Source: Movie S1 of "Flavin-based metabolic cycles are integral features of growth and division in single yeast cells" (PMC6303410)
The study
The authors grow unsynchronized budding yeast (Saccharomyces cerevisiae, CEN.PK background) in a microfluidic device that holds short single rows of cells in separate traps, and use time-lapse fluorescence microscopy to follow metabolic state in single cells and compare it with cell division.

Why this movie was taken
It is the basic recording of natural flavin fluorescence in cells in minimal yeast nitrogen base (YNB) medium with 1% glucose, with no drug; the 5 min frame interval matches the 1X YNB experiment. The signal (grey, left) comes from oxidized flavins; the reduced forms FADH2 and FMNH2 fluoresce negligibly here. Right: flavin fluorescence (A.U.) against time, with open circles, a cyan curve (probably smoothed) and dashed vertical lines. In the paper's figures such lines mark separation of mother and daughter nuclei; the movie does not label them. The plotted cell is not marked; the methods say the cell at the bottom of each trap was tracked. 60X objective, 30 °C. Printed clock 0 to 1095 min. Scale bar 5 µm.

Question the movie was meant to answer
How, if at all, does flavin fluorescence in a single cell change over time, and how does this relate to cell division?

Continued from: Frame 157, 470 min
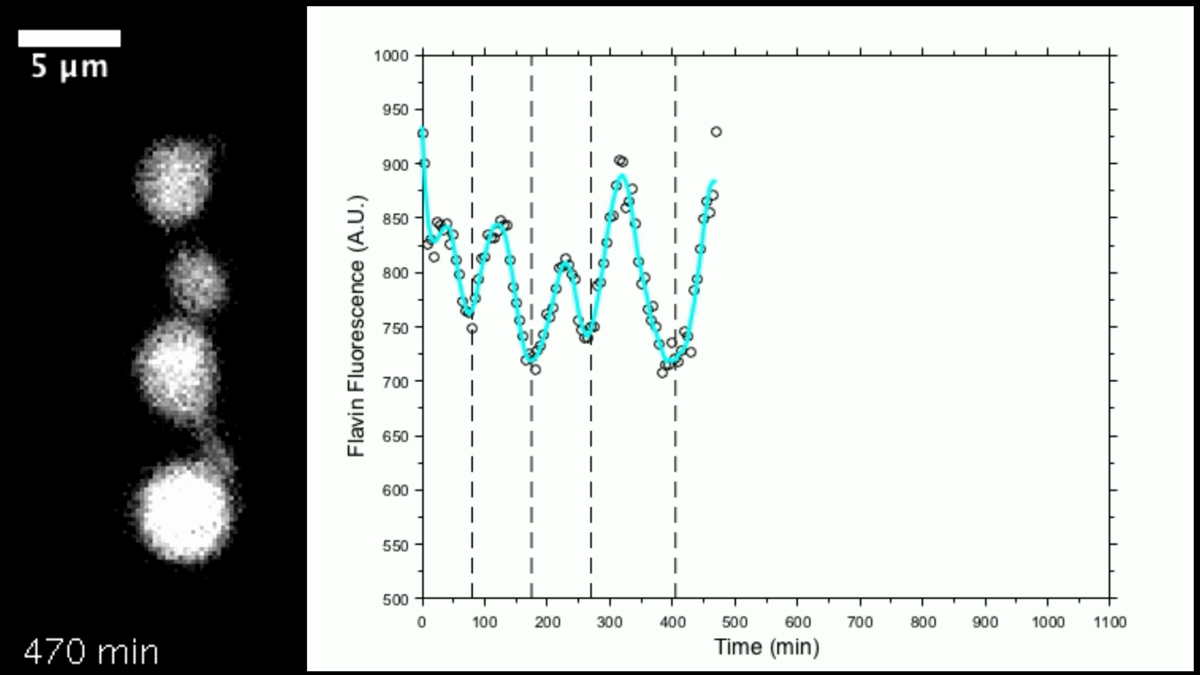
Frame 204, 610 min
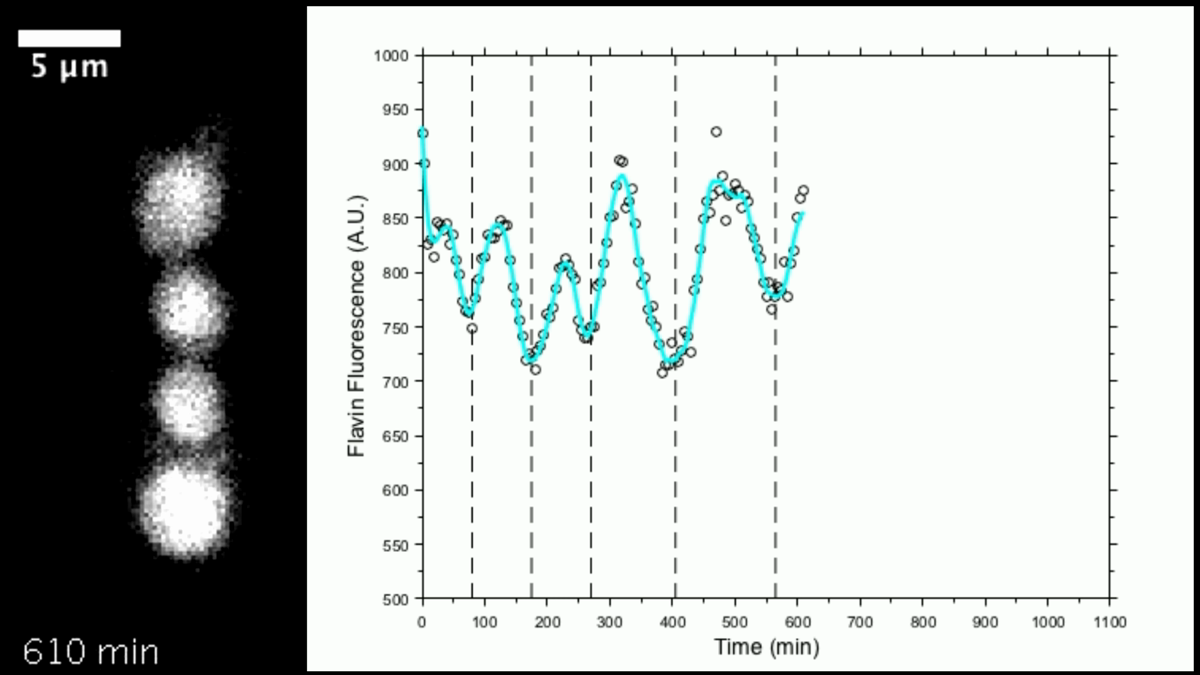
The mother cell holds her flavin signal high through a long pause before her next true bud, then falls and recovers around a fifth division. The isolated 930-unit point was probably a disturbance, since her signal then stays mostly near 850-890 until about 515 min. It begins to fall just as a faint bud emerges beside her around 515-540 min, reaching about 766 at 560. The mark follows at 565, 160 min after the last, and by 610 the trace is back near 875. The high plateau stretched with the delay, so oxidation probably accompanies G1, while bud emergence to nuclear separation takes roughly 50 min. The trough is shallower than the last.

The ambiguous outgrowth was probably two things. The fourth daughter's first bud rounds up from it by 490-500 min and grows large without a mark in the mother's trace, and the mother then makes her own. A fainter patch stays on the mother's flank and does not grow; it could be a stalled bud or attached material.

That granddaughter and the mother's fifth bud brighten from 560 to 610 min, so recovery is shared. The cells beyond the fourth daughter leave the row, and a faint outgrowth on her far side may be her next bud.

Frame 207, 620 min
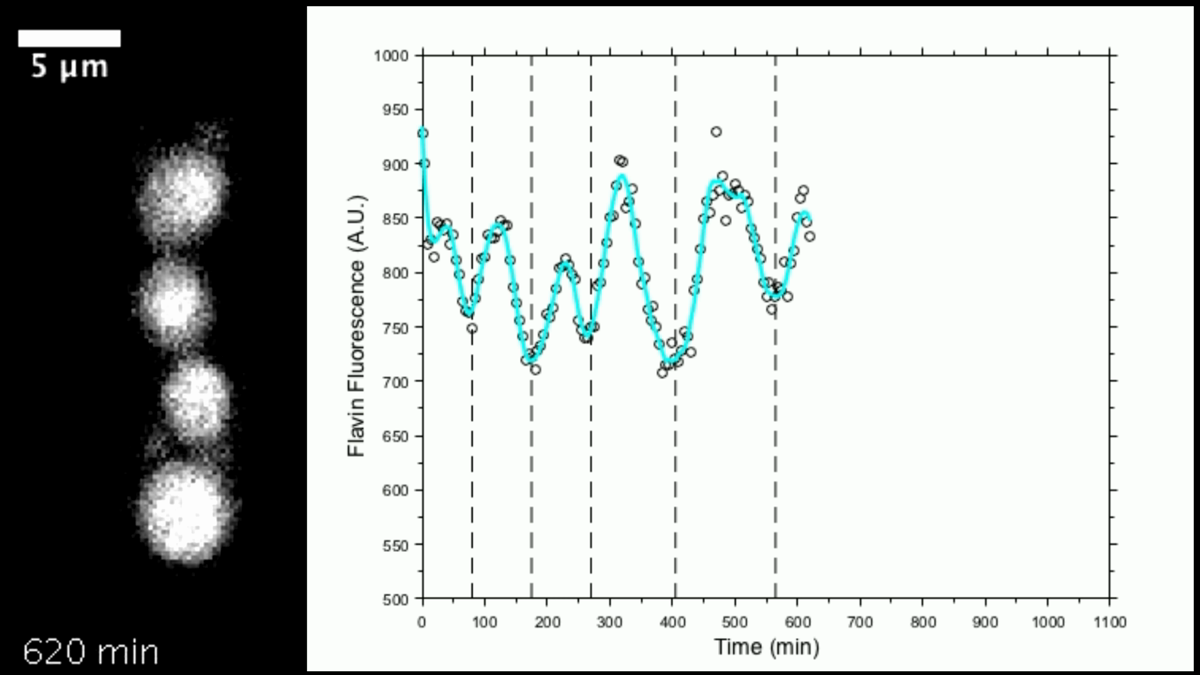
The mother cell has probably ended her fifth recovery and begun a sixth decline as budding restarts. Her flavin signal tops out near 875 units at 610 min, then falls to about 846 and 833 over the next 10 min. Two points are close to the usual scatter, but the timing fits: this peak comes about 45 min after the fifth mark, much as in the first three cycles. The long high plateau before the fifth division was therefore not a permanent slowing, and the probably oxidized phase seems to shorten again when the next bud comes sooner.

Faint material already lay between the mother and her fifth daughter at 610 min; by 620 it resolves into two dim patches on opposite sides of the gap, and the daughter is displaced sideways. One is new and probably a young bud, most likely the mother's. The other lies where the non-growing patch already sat on the mother's flank, so it need not be a bud. The new bud's dimness makes flavoprotein transfer an unlikely cause of the drop, so early flavin reduction is favoured. No sixth mark has appeared.

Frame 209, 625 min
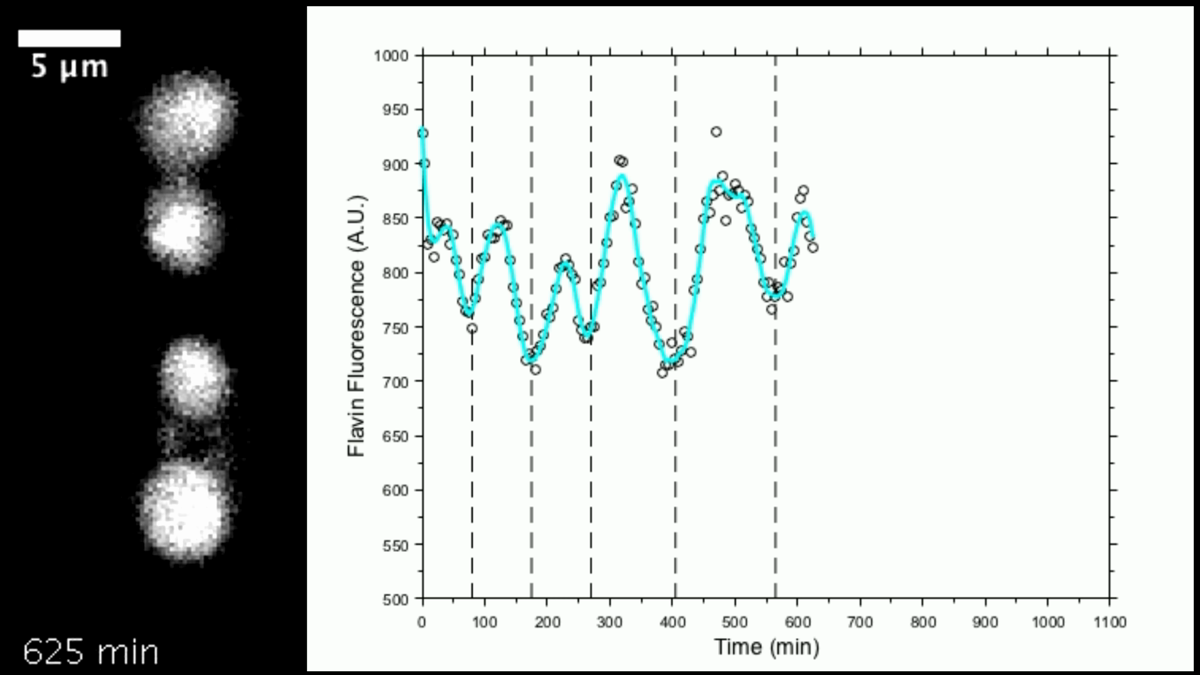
The mother cell keeps moving into her sixth flavin decline while her probable young bud remains dim beside her. Her signal slips from about 833 to 823 units, a third consecutive fall and roughly 50 below the 610 min peak. The new step alone is within the scatter, but the run makes a real decline more likely. That fits early flavin reduction around bud emergence, with no sixth mark yet.

The new patch and the older one on the mother's flank still lie between her and the fifth daughter, who moves about 1 µm away. A growing bud may help to space them, but its parentage is not yet certain. The fourth daughter and her daughter shift together by nearly 4 µm, opening a gap beside the fifth daughter. Flow probably moved them, since growth is too slow for this; their shared movement suggests they are still attached or adhering. The outgrowth on the fourth daughter's far side is no longer distinct, so it remains unconfirmed as a bud.

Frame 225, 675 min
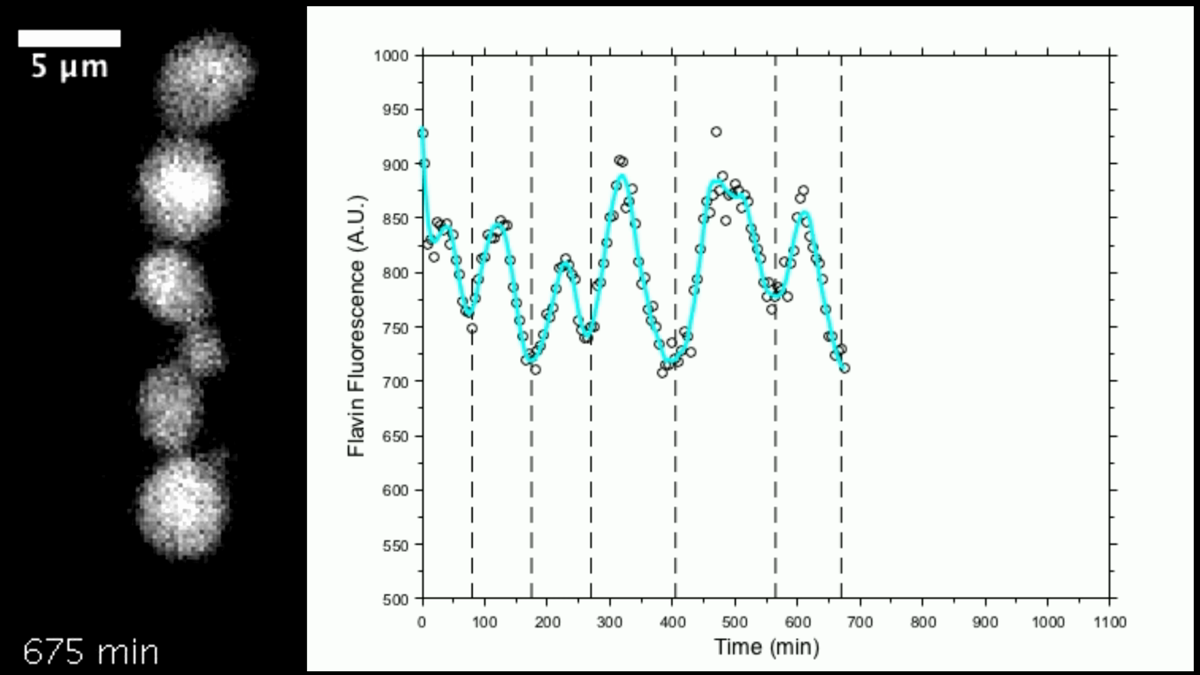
The mother cell completes her sixth flavin decline and reaches her sixth division mark while still in the trough. Her signal falls from 823 units at 625 min to about 793 at 640, drops fastest to about 741 by 650, then stays near 710-730 through the mark at 670. This mark comes 105 min after the last, so both the flavin rhythm and division have returned to a shorter cycle together. Flavoproteins probably become more reduced during bud growth, although transfer into the enlarging bud could add to the later, steeper fall. Recovery has yet to show.

The newer patch above the mother rounds into her sixth bud and pushes the fifth daughter against the fourth daughter's own daughter. A smaller outgrowth, clear from about 655-660 min, is probably the fifth daughter's first bud, because she tapers toward it. She dims as it enlarges, while the fourth daughter's daughter grows and stays bright, so neighbours again follow their own phases. The fourth daughter, at the end of the row, dims. The faint patch on the mother's flank persists without growing and remains unexplained.

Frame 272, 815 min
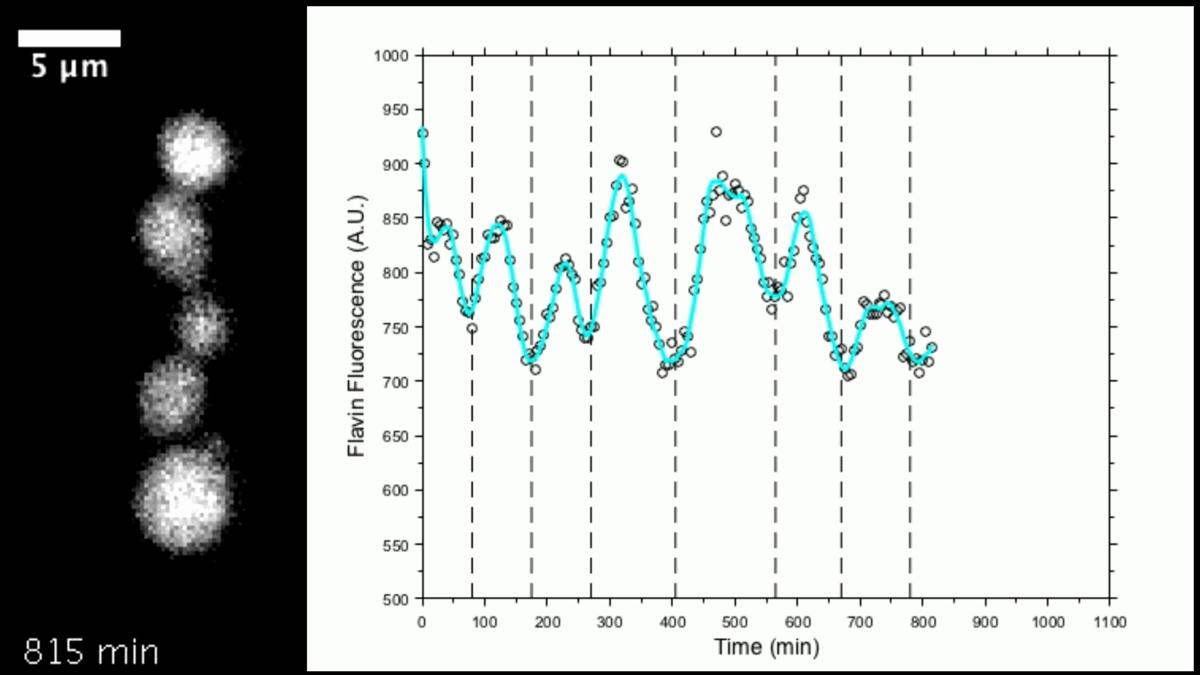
The mother cell completes a seventh flavin cycle with much smaller amplitude but intact division timing. Her signal bottoms near 705 units at 680-685 min, 10-15 min after the sixth mark, recovers to about 770 by 705, then stays near 760-780 until 765. It falls to about 725 at 770-775, just before the seventh mark at 780, and reaches about 710 by 795; the later points, 720-745, do not yet establish recovery. The marks lie 110 min apart, so the flavin rhythm can keep step with division without large swings. Probably less flavin reoxidized, or less flavoprotein accumulated; her neighbours still brighten strongly, which argues against a dimmer lamp.

Her seventh bud is visible by 735 min and clearly larger by 765 while she remains on the plateau. The decline can therefore lag budding by about 30 min, and transfer into the bud regains some weight as a contributor. The abrupt step at 770 coincides with two large cells leaving the row, so a disturbance may sharpen it, but the signal stays low afterwards.

The sixth daughter brightens by 720-765, then dims as an outgrowth, probably her first bud, enlarges beside her. The fifth daughter's offspring also grows and brightens. The fourth daughter and her daughter leave the row together, then the fifth.

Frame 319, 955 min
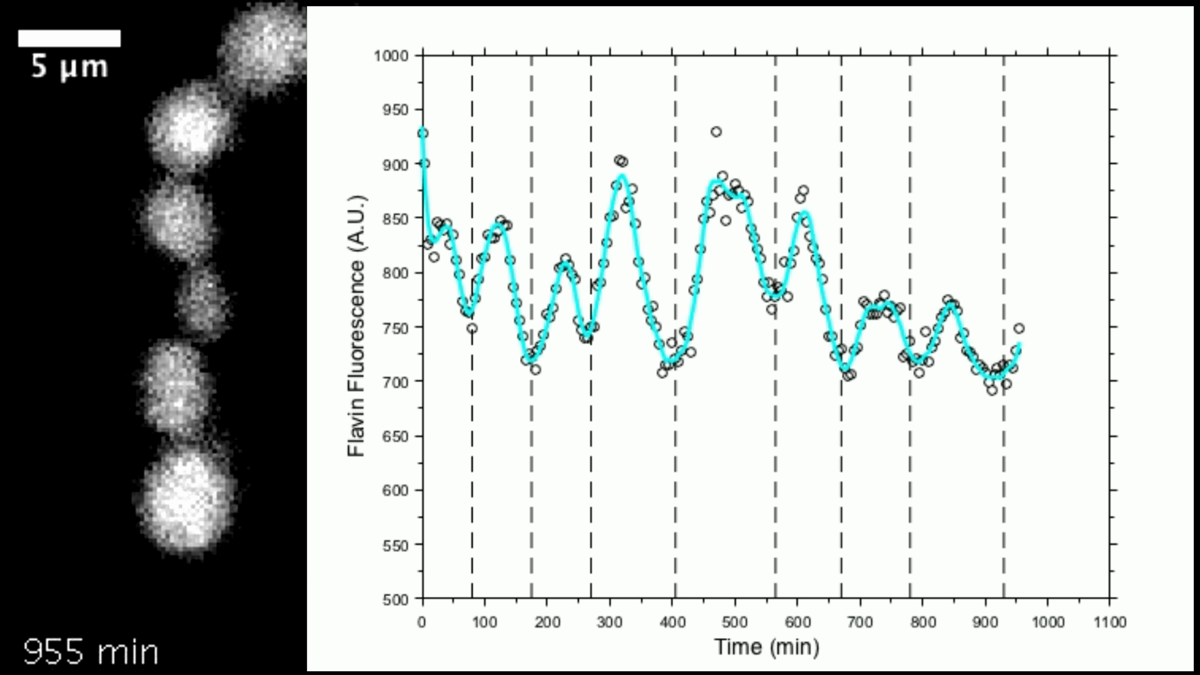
The mother cell completes an eighth flavin cycle, this time stretching its low-signal phase, in which flavins are probably more reduced. Her signal recovers after the seventh mark to about 775 units at 840-845 min, then falls to about 740 by 860, when her eighth bud is only a tiny spot. That favours reduction starting around bud emergence, since so small a bud could have taken little flavoprotein. The trace then sits near 690-720 from about 885 through the eighth mark at 930 min.

This mark comes 150 min after the last. In the long fifth cycle the high plateau lengthened before budding; here the trough lengthens while the bud grows. The flavin pool therefore keeps step with cell-cycle phase rather than with a fixed clock, which does not show which of the two sets the pace; why budded growth slowed is not shown.

The final rise to about 748 suggests recovery but needs more points. The seventh daughter brightens, then dims as her probable first bud, faint by 905 min, enlarges. The sixth daughter's offspring brightens by 930 as the mother remains low, again on its own phase.

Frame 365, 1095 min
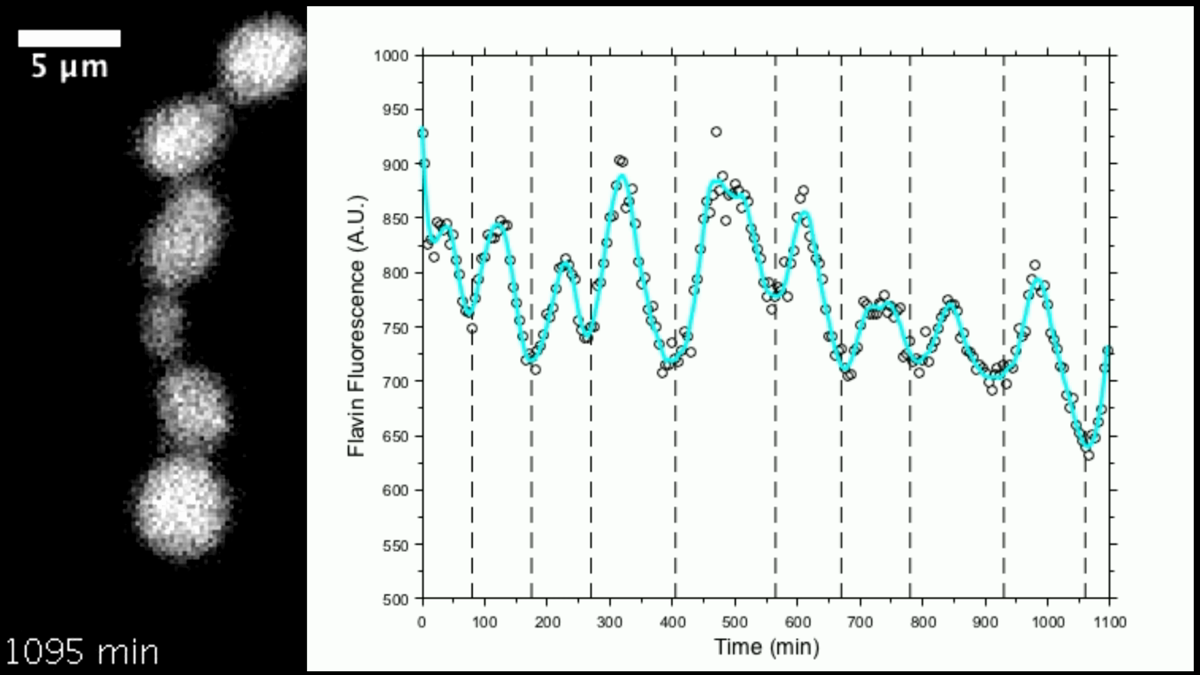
The mother cell completes a ninth flavin cycle, the deepest of the movie. Her signal recovers to about 807 units at 980 min, 50 min after the eighth mark, then falls as a faint ninth bud appears beside her around 1000 min. It reaches about 632 at 1065, next to the ninth mark at 1060, and rebounds to about 728 by the end. Her ninth daughter brightens slightly during that rebound, so the recovery is again shared. The lower trough may add some loss of flavoprotein to flavin reduction.

The eighth daughter brightens until about 1025 min, then dims as a bud, probably her first, grows from her tapered end. The seventh daughter's offspring brightens by 1070 while the mother is low, again on its own phase.

All nine marks fall within about 20 min of a flavin low despite intervals of 95-160 min. The rhythm therefore stays locked to this cell's division rather than to a fixed clock, without population synchrony. Locking does not show that division drives it: in other work, metabolic oscillations in NAD(P)H, ATP or flavins continue in yeast that are not going through the cell cycle (PMC9970877), so a metabolic cycle may instead gate division. Intensity alone cannot separate redox state from flavoprotein content.

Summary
In yeast, flavin cofactors lose fluorescence when they accept electrons from metabolism and regain it when they pass them on. The signal therefore reports redox balance, along with flavoprotein content. The lower cell, whose own brightness tracks the plotted trace, dropped from about 930 to 826 units within 10 min together with its neighbour, perhaps adjusting after loading. She then made nine buds, her flavin signal usually falling around bud emergence, reaching a low near each division mark and recovering afterwards, often as her daughter brightened too. The marks fell at 80, 175, 270, 405, 565, 670, 780, 930 and 1060 min. When division slowed, the rhythm stretched with it: a high, probably oxidized plateau lasted from about 455 to 515 min before the fifth bud, and a trough from about 885 to 930 min during eighth-bud growth. Peaks were highest near 320 min and during that plateau, mostly lower after 625 min, and the deepest low came at 1065 min. Neighbours brightened and dimmed on their own schedules.

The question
Flavin fluorescence rises and falls about once per division cycle. In this cell all nine marks lie within about 20 min of a low, despite intervals of 95-160 min, so the rhythm is locked to division rather than to a fixed clock and needs no population synchrony. The traces at 185, 425, 625 and 1095 min show this building up; 135 and 610 min show recovery with division.

The locking does not mean that division drives the rhythm. In the paper's Movie S3, whose conditions are not identified here, the bottom cell makes no visible bud and carries no division mark, yet its flavin signal still rises and falls, irregularly. Other work likewise reports metabolic oscillations in yeast that are not going through the cell cycle (PMC9970877). A metabolic cycle that can run alone and normally couples to division fits best.

The movie answers the question clearly for timing in one cell, but only partly overall. The lines probably mark nuclear separation, but no nuclei are shown. The movie cannot separate redox change from flavoprotein content, show which process drives which, or say how typical this cell is.

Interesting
1. The mother was already dimming when her bud was a tiny spot (345 and 860 min). Flavin reduction probably begins around bud emergence, before much flavoprotein could move into the bud; moderately sure, since in the seventh cycle the fall came about 30 min after the bud. Imaging flavins with NAD(P)H and a tagged flavoprotein, or in cells with impaired mitochondrial transport into buds, would separate redox from content.

2. Delays stretched different phases: the high signal when unbudded (fifth cycle), the low signal when budded (eighth). Either cell-cycle phase holds the metabolic state, or a slowed metabolic cycle holds back division; unsure, from one example each. Oscillations are reported to continue under alpha factor or Cdc20 depletion (PMC9970877), which favours the second. Imaging flavins and a nuclear marker through such arrests and release would show whether division restarts only at one flavin phase.

3. Swing size varied far more than timing allowed: about 195 units in the fourth cycle but 70 in the seventh, with lower peaks late. This could reflect respiratory capacity, flavoprotein loss, early ageing or bleaching; unsure. Many aged mothers, varied light dose, and uncoupler and cyanide calibration of the fully oxidized and reduced signals would discriminate.

